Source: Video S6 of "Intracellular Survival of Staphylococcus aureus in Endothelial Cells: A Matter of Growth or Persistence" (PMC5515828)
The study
The authors infect the human endothelial cell line EA.hy926 with the methicillin-resistant S. aureus strain USA300 for 1 h at about one bacterium per cell, wash with gentamicin to remove bacteria outside the cells, keep gentamicin (an antibiotic that enters host cells poorly) in the medium, and follow the bacteria that were taken up over days.

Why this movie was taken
Other movies begin 1 h after infection; this one looks at a late stage, 7 days after the bacteria were taken up. The bacteria are wild-type USA300 carrying a GFP plasmid (green); the host cells are seen in transmitted light (grey). The caption lists no other colour, and does not say whether a dye for dying cells was added. Single panel. The printed clock runs from 00:00 to 13:20 (hours:minutes) and counts from the start of this recording, not from infection; 41 frames, so 20 min apart. Scale bar 50 µm.

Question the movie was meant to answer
What do the GFP-labelled bacteria and their host cells do over several hours at this late time after infection?

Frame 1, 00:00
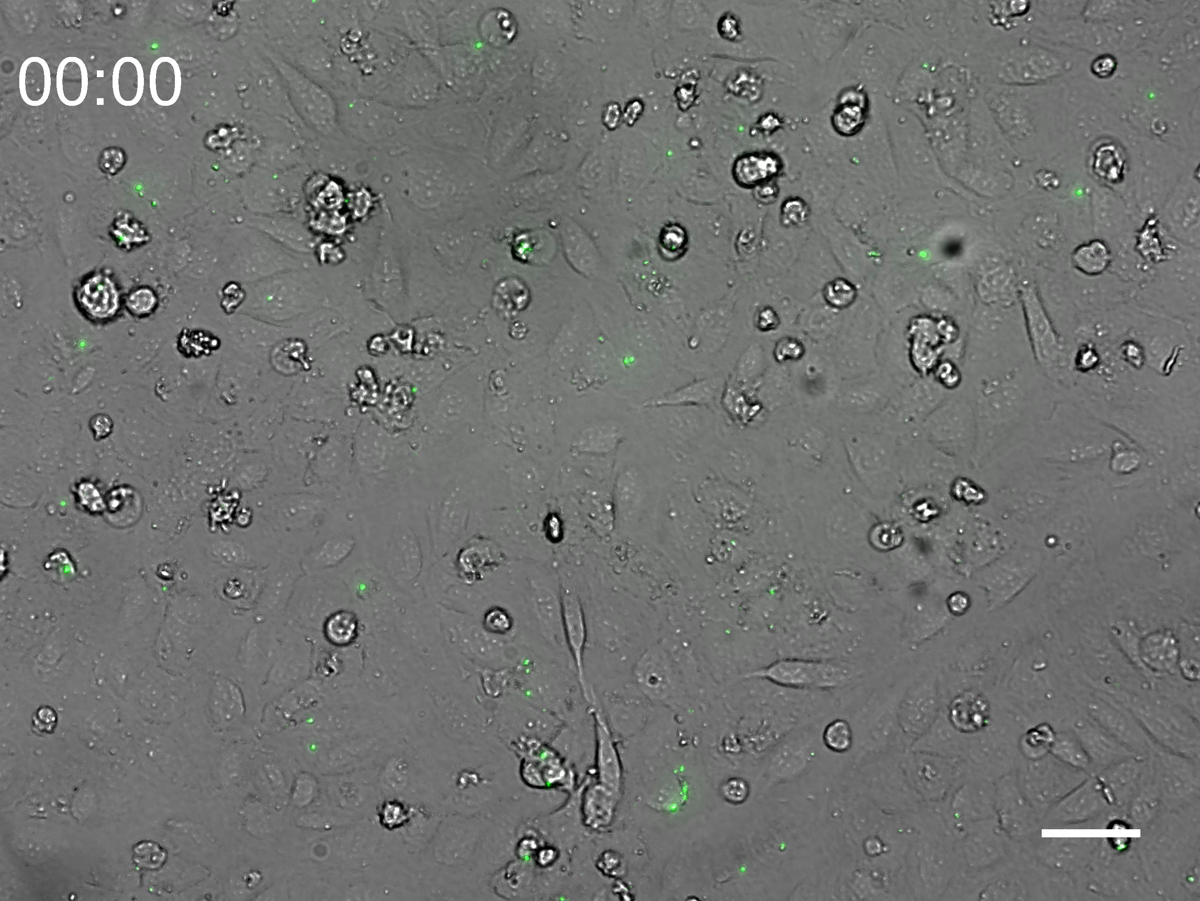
Seven days after uptake, the endothelial culture and USA300 appear to coexist. EA.hy926 cells still form a largely continuous, flat monolayer with faint oval nuclei and a few spindle-shaped cells, while rounded, refractile cells and blebbed fragments, probably dead or dying, lie scattered over it. One frame cannot say whether infection killed them or a week of crowded culture did.

Endothelial cells normally engulf S. aureus through fibronectin bridging to integrins and route it into phagosomes that mature toward lysosomes. In other work, the bacteria either escape to the cytosol, multiply and kill the host with toxins, or persist quietly, sometimes as slow-growing variants. Gentamicin kills most bacteria that are released but reaches those inside cells poorly, so the host cell is both shelter and trap.

GFP marks sparse bacteria: isolated points or small groups over the flat cells, some signal in rounded cells and debris, and one larger irregular cluster near the spindle cells low in the field. Most cells show none, so no general overgrowth is under way. GFP is stable and plasmids can be lost, so a bright point need not be alive and a dark cell need not be sterile. The recording will test whether any of these bacteria resume growth, and what then happens to their hosts.

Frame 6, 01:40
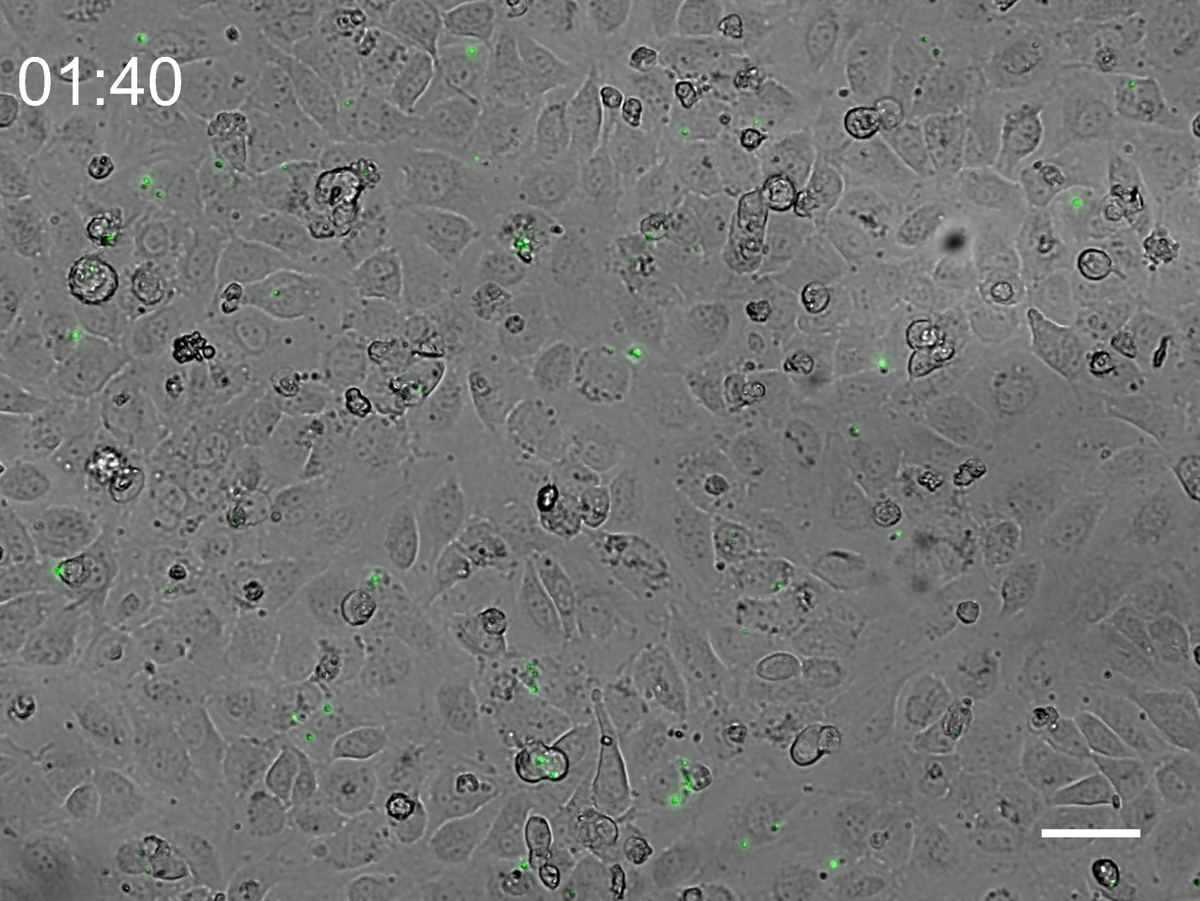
The intracellular bacteria are holding steady rather than multiplying. Freely growing S. aureus, doubling about every 30 min, would expand roughly tenfold in 100 min, yet total GFP rises only by about a quarter, mostly as the layer comes into focus, and then levels off. The irregular cluster near the spindle cells resolves into separate points spread over about one cell's width. Slow growth, or killing balanced against growth, would both fit.

The EA.hy926 layer is largely intact, with closely apposed polygonal cells and visible nuclei. Its sharper borders come mainly from drifting focus, not from new spreading, although one spindle cell at the right does seem to shorten and broaden. Dead-looking rounded bodies persist with no clear new wave of death.

Some bacteria travel: near the right of the layer, two GFP points drift about 45 µm together in the first 20 min. By 01:00 one has settled, while the other carries on with a small dark particle attached on changing sides and no cell body around it. S. aureus cannot swim, and steps wider than a cell argue against transport inside one host, so these bacteria probably ride loose debris over the layer.

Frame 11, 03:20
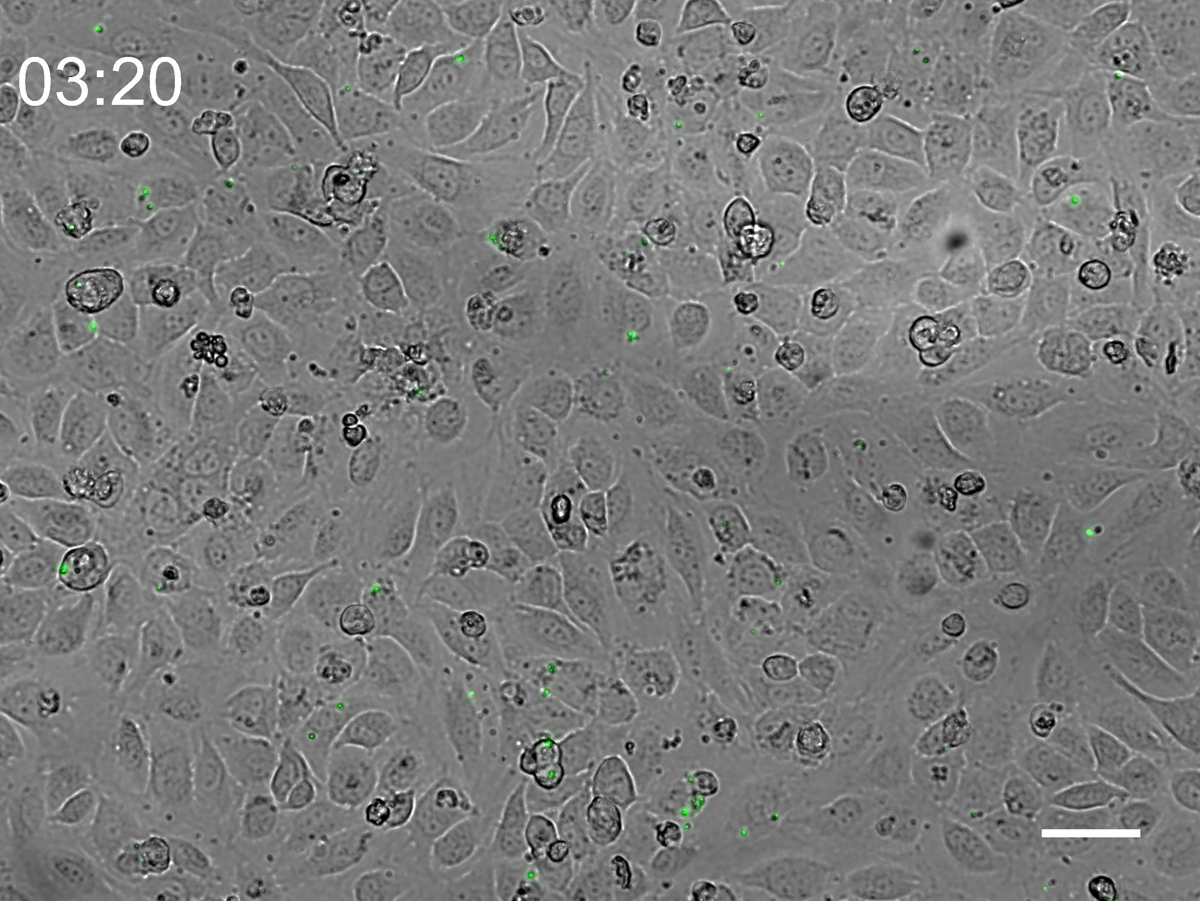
The population still shows no outbreak, and visible GFP now begins to fall: by 03:20 the total is about a third below its level at 01:40. The irregular cluster near the spindle cells, the debris-like body left of centre and a point in a flat cell at the upper right all lose signal. A shared cause, such as bleaching or fading expression, is therefore likelier than clearance by particular hosts.

The loose GFP-bearing particle covers roughly 200 µm of path at about 1.5–3 µm/min, crossing several cell widths while nearby points stay almost fixed. It turns over as it goes and no cell body moves with it, so debris drifting above the layer fits better than a migrating host.

The EA.hy926 monolayer stays closed, but individual cells remodel. The spindle cell low in the layer withdraws its long tail and becomes oval, and an elongated cell above centre contracts as a rounded neighbour shifts over it. Neither carries obvious GFP, so local bacterial growth is not the evident trigger; ordinary retraction or dying remains possible. At the far left, a flat cell that does bear a bright GFP point rounds up between 03:00 and 03:20, which could begin division, retraction or death.

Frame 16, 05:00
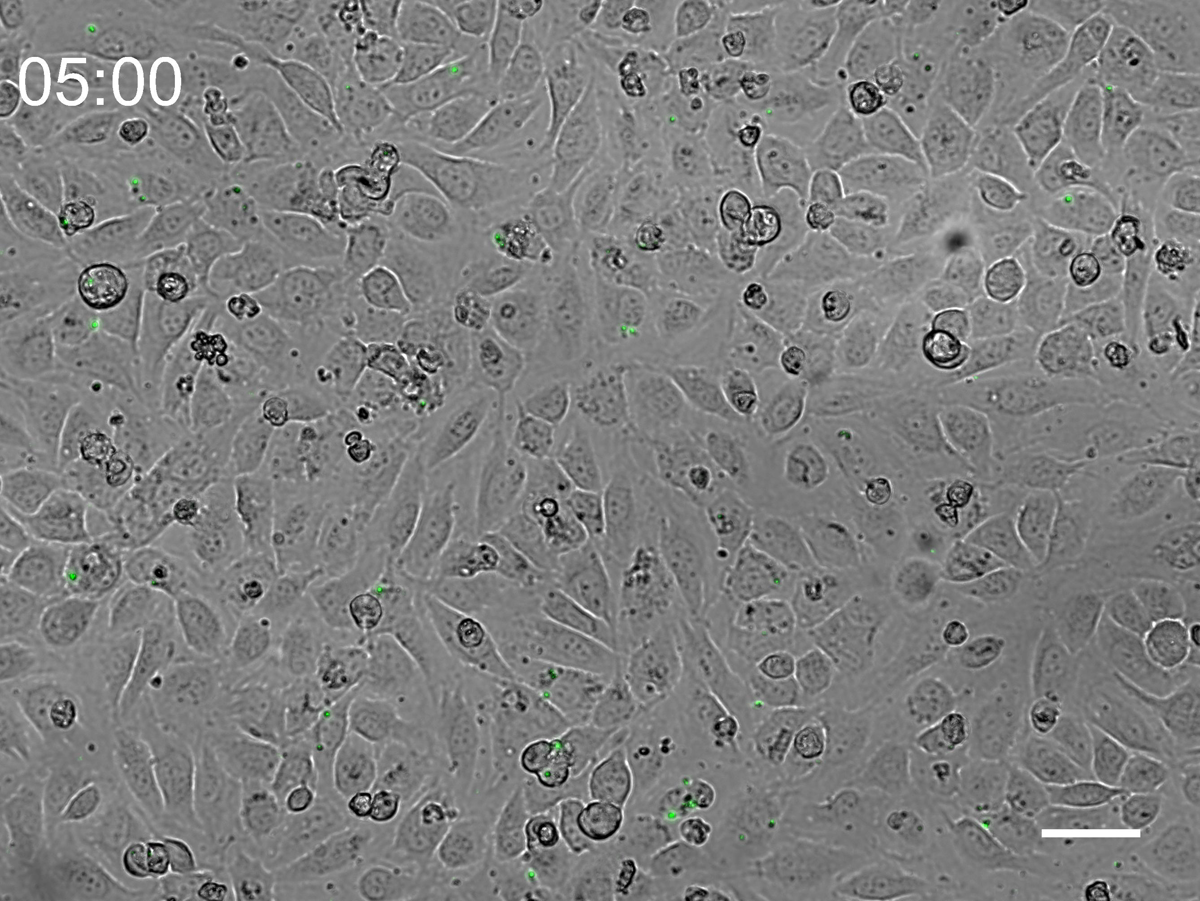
The bacteria still are not outgrowing their hosts. By five hours, more than enough for freely growing S. aureus to overrun the field, GFP remains in sparse points, the irregular cluster low in the layer has not expanded, and total signal is about half of what it was at 01:40. One point in a flat cell at the upper right stays beside that intact-looking host throughout while it dims, consistent with quiet persistence or with a dead bacterium whose GFP is bleaching.

The rounded GFP-bearing cell at the far left blebs at 03:40 and by 04:00 has spread again, its margin beaded as it re-adheres. It keeps both its refractile inclusion and its GFP point through 05:00, and no second daughter appears. This host therefore contracts and recovers with its bacteria still aboard; its rounding was not death.

A cell cluster at the upper right without obvious GFP also changes, its bulges consolidating into one smooth sphere by 04:00, probably blebs merging as a dying cell swells.

At the right edge, a cell that was flat at 04:40 stands fully rounded among intact neighbours at 05:00. It may be entering mitosis or beginning to die; division or blebbing next would decide.

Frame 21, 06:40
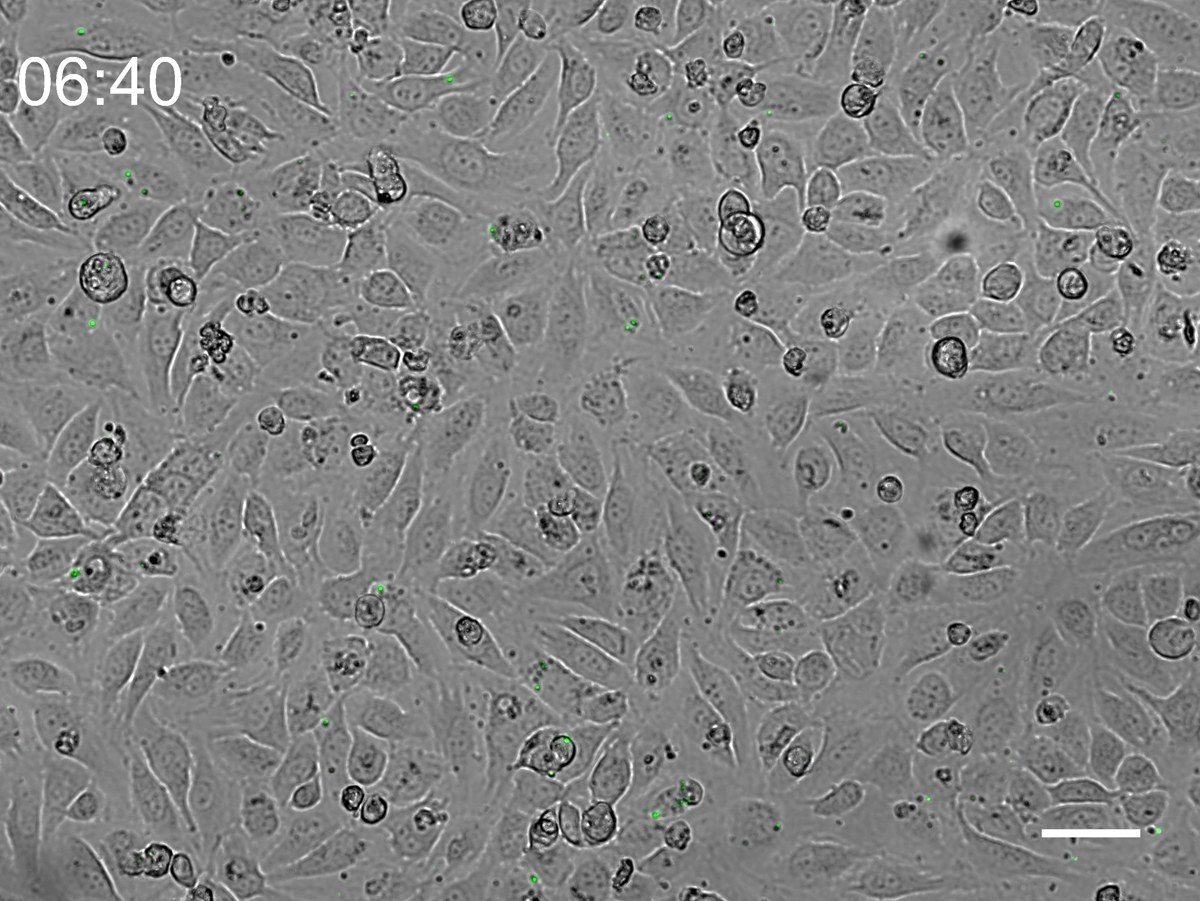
The bacteria still do not multiply: GFP stays in sparse points with no expanding microcolony, and the total has fallen to about a third of its 01:40 level. Points within two flat cells at the upper right stay with intact-looking hosts for another 100 minutes, consistent with restrained growth or fading GFP in dead bacteria.

Change is concentrated in already rounded bodies. Low in the layer, GFP-bearing spheres rearrange until one round body with GFP along part of its rim sits within the outline of a larger, angular cell. A neighbour may be engulfing a dying infected cell, which would pass bacteria on while shielding them from gentamicin; overlap or a swollen vacuole would look similar.

The rounded cell at the right edge stays smooth and attached, with dark clumped material inside, and has neither divided nor blebbed 100 minutes after rounding from a flat neighbour. Mitotic rounding often lasts about an hour, so a slow mitosis fits best, with early death still possible. At the upper left, a cell becomes wrinkled and refractile without obvious GFP, probably through dying or detachment, so visible bacteria are not required for such changes.

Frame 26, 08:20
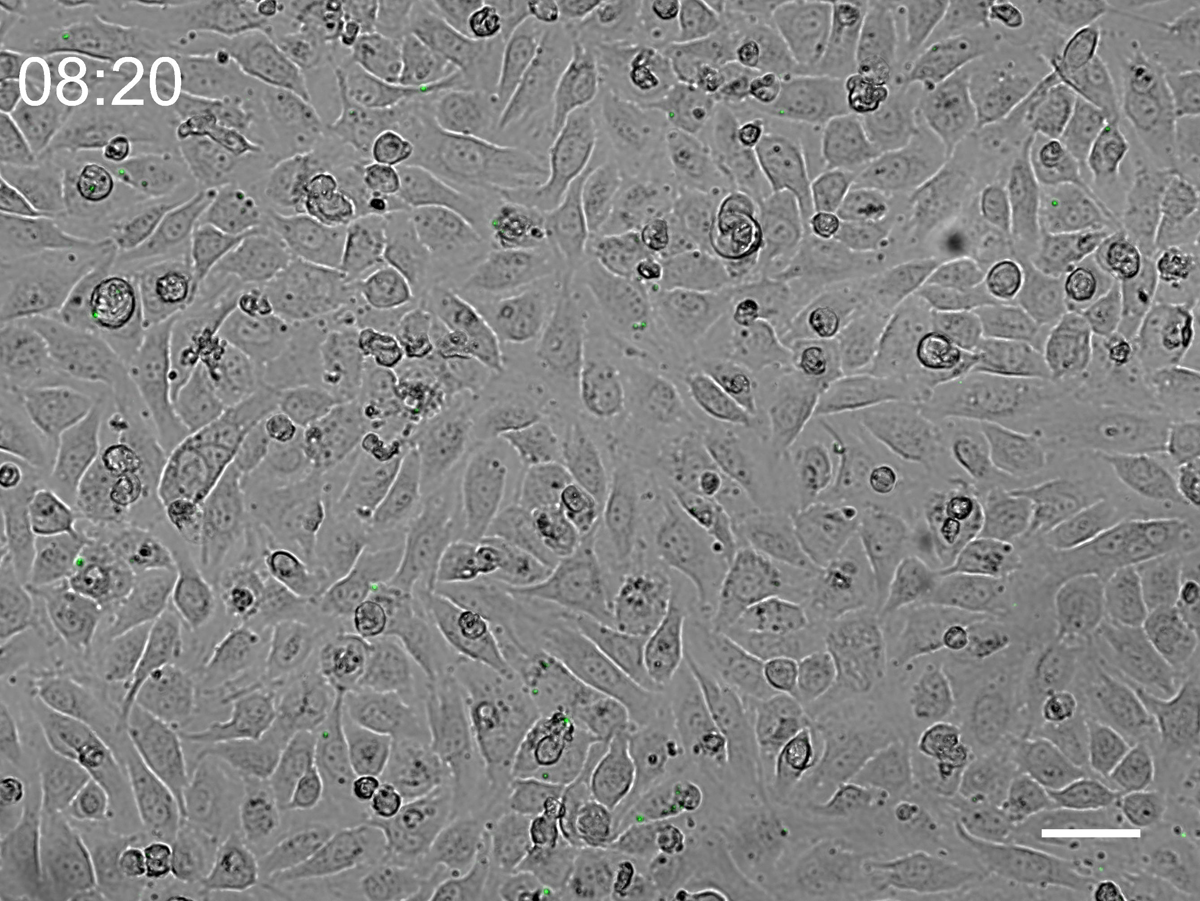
The host layer renews itself while the bacteria remain contained. The rounded cell at the right edge divides: a single sphere at 06:40 becomes two blebbing lobes at 07:00 and two cells at 07:20, which flatten among angular neighbours by 08:20. Its rounding lasted about two hours. In other cells, polar blebs release cortical tension during cytokinesis, so blebbing here is part of division, not death.

GFP is still confined to small groups and down to about a quarter of its 01:40 level. The irregular cluster low in the layer proves to be several points strung along one small elongated cell with a rounded end. As this host lengthens, its bacteria spread into a line without multiplying.

Inside the angular cell nearby, the smooth round body becomes smaller and irregular, with GFP still beside it, while the surrounding cell stays spread. Digestion of an engulfed corpse would fit, although a collapsing vacuole would look similar. To the right, two compact bodies without obvious GFP stay over the same granular cell, whose outline sharpens; no new uptake is seen.

At the upper left, two rounded bodies that were pressed together until 07:00 separate into two spheres by 07:20. A large rounded cell, itself holding GFP, drifts onto a nearly stationary GFP point; overlap alone does not show uptake.

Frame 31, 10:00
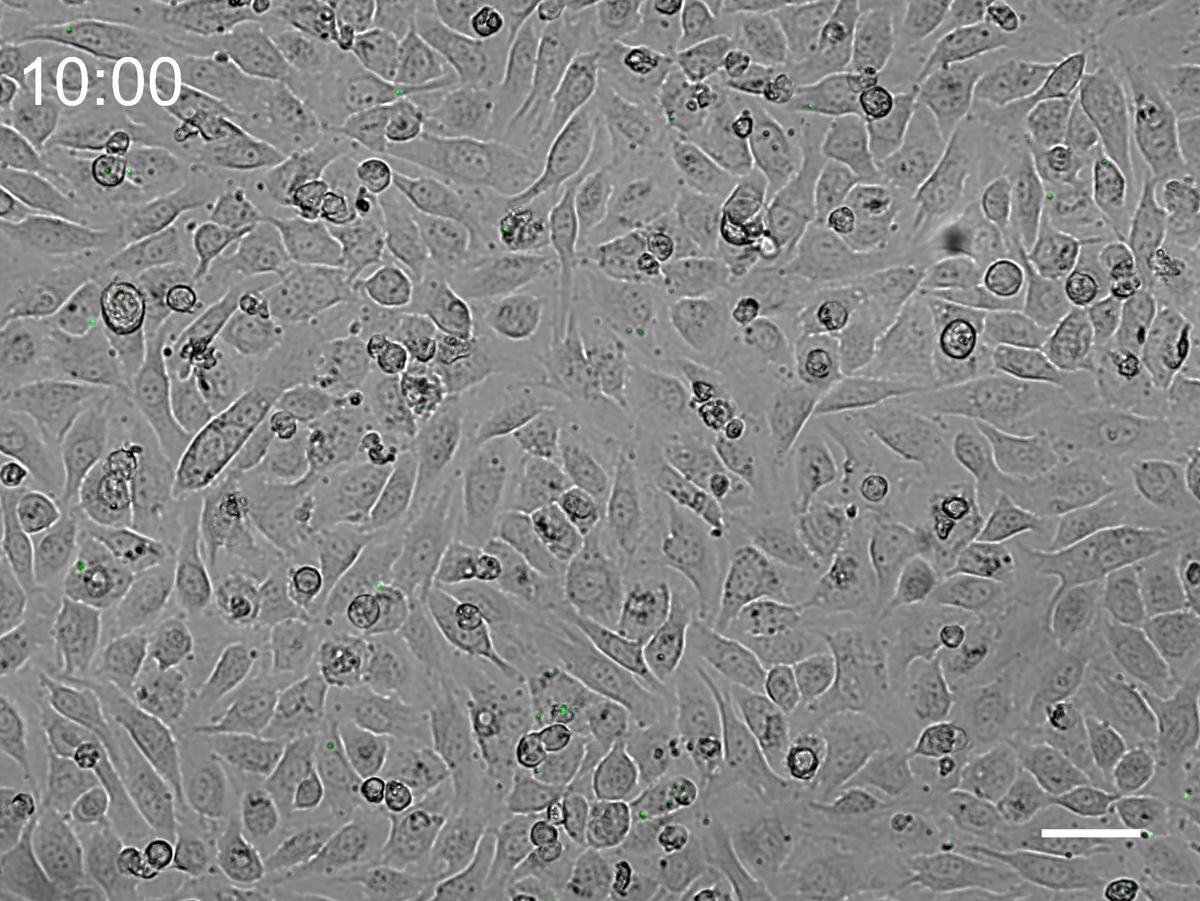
Host cells keep dying one at a time while the bacteria stay contained. Near the centre-right, a narrow cell without obvious GFP breaks into a cluster of round blebs between 08:20 and 08:40, then condenses into smaller, darker fragments by 10:00. This speed and sequence fit apoptosis, in which actomyosin contraction drives blebbing, although no death marker confirms it. Above it, the large vacuole-filled sphere changes shape and by 09:20 is extruding bright, rounded material, probably as it ruptures or sheds blebs. Neither change needs a visible bacterial burst, though GFP-negative bacteria or earlier toxin damage cannot be excluded.

GFP remains in small groups and dims further, to under a fifth of its 01:40 level. In the angular cell low in the layer, the irregular body is round again by 08:40, and two sharp spheres sit beside the GFP by 10:00; this weakens my digestion reading and favours a changing vacuole or shifting debris.

At the left, the large rounded cell moves off the GFP point it had drifted over and both keep their own signal, so that contact did not end in uptake.

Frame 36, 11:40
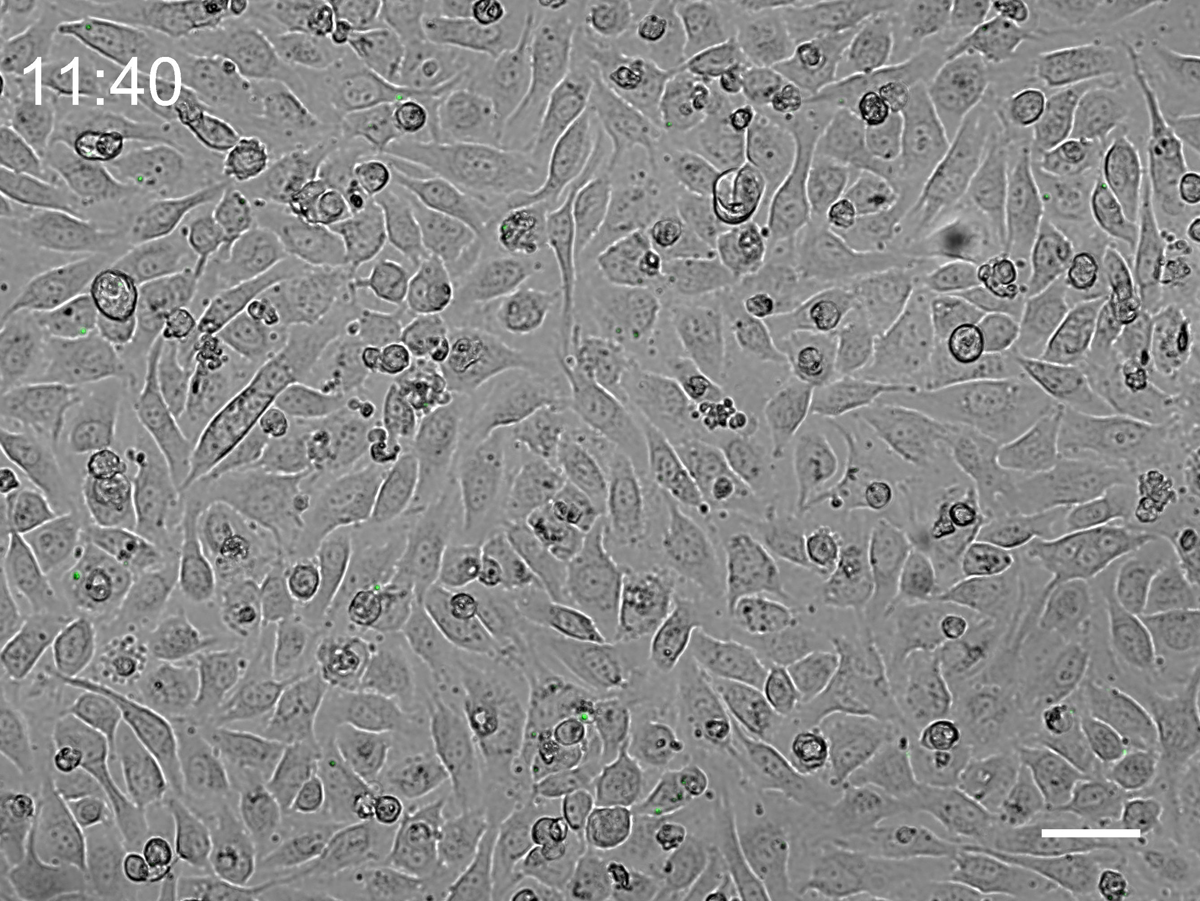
Two more host cells near the right side of the layer take on the look of apoptosis, again without visible bacterial growth. One is still flat and angular at 10:20, rounds into a lumpy body by 10:40, and is a cluster of blebs from 11:00. The other, a smooth sphere until 10:40, breaks into blebs by 11:00, so a rounded cell can stay smooth for some time before it fragments. Neither carries obvious GFP. Stress from a week of crowded culture, earlier toxin exposure or GFP-negative bacteria could each be the cause. Without uninfected cells, the movie cannot separate them.

The large vacuole-filled sphere loses its bright protrusion and regains a smooth outline by 11:00, persisting as a vacuolated oval. It did not burst, so shedding of blebs or contents fits better than rupture. Granular material shows in the flat cell beneath it as it shifts aside; whether it was taken up is unclear.

GFP points beside two flat cells at the upper right keep fading but neither multiply nor spread, and their hosts stay intact. At the upper left, a round body shifts off a GFP point that stays over the flat cell, suggesting that those bacteria belong to the layer and not to the debris.

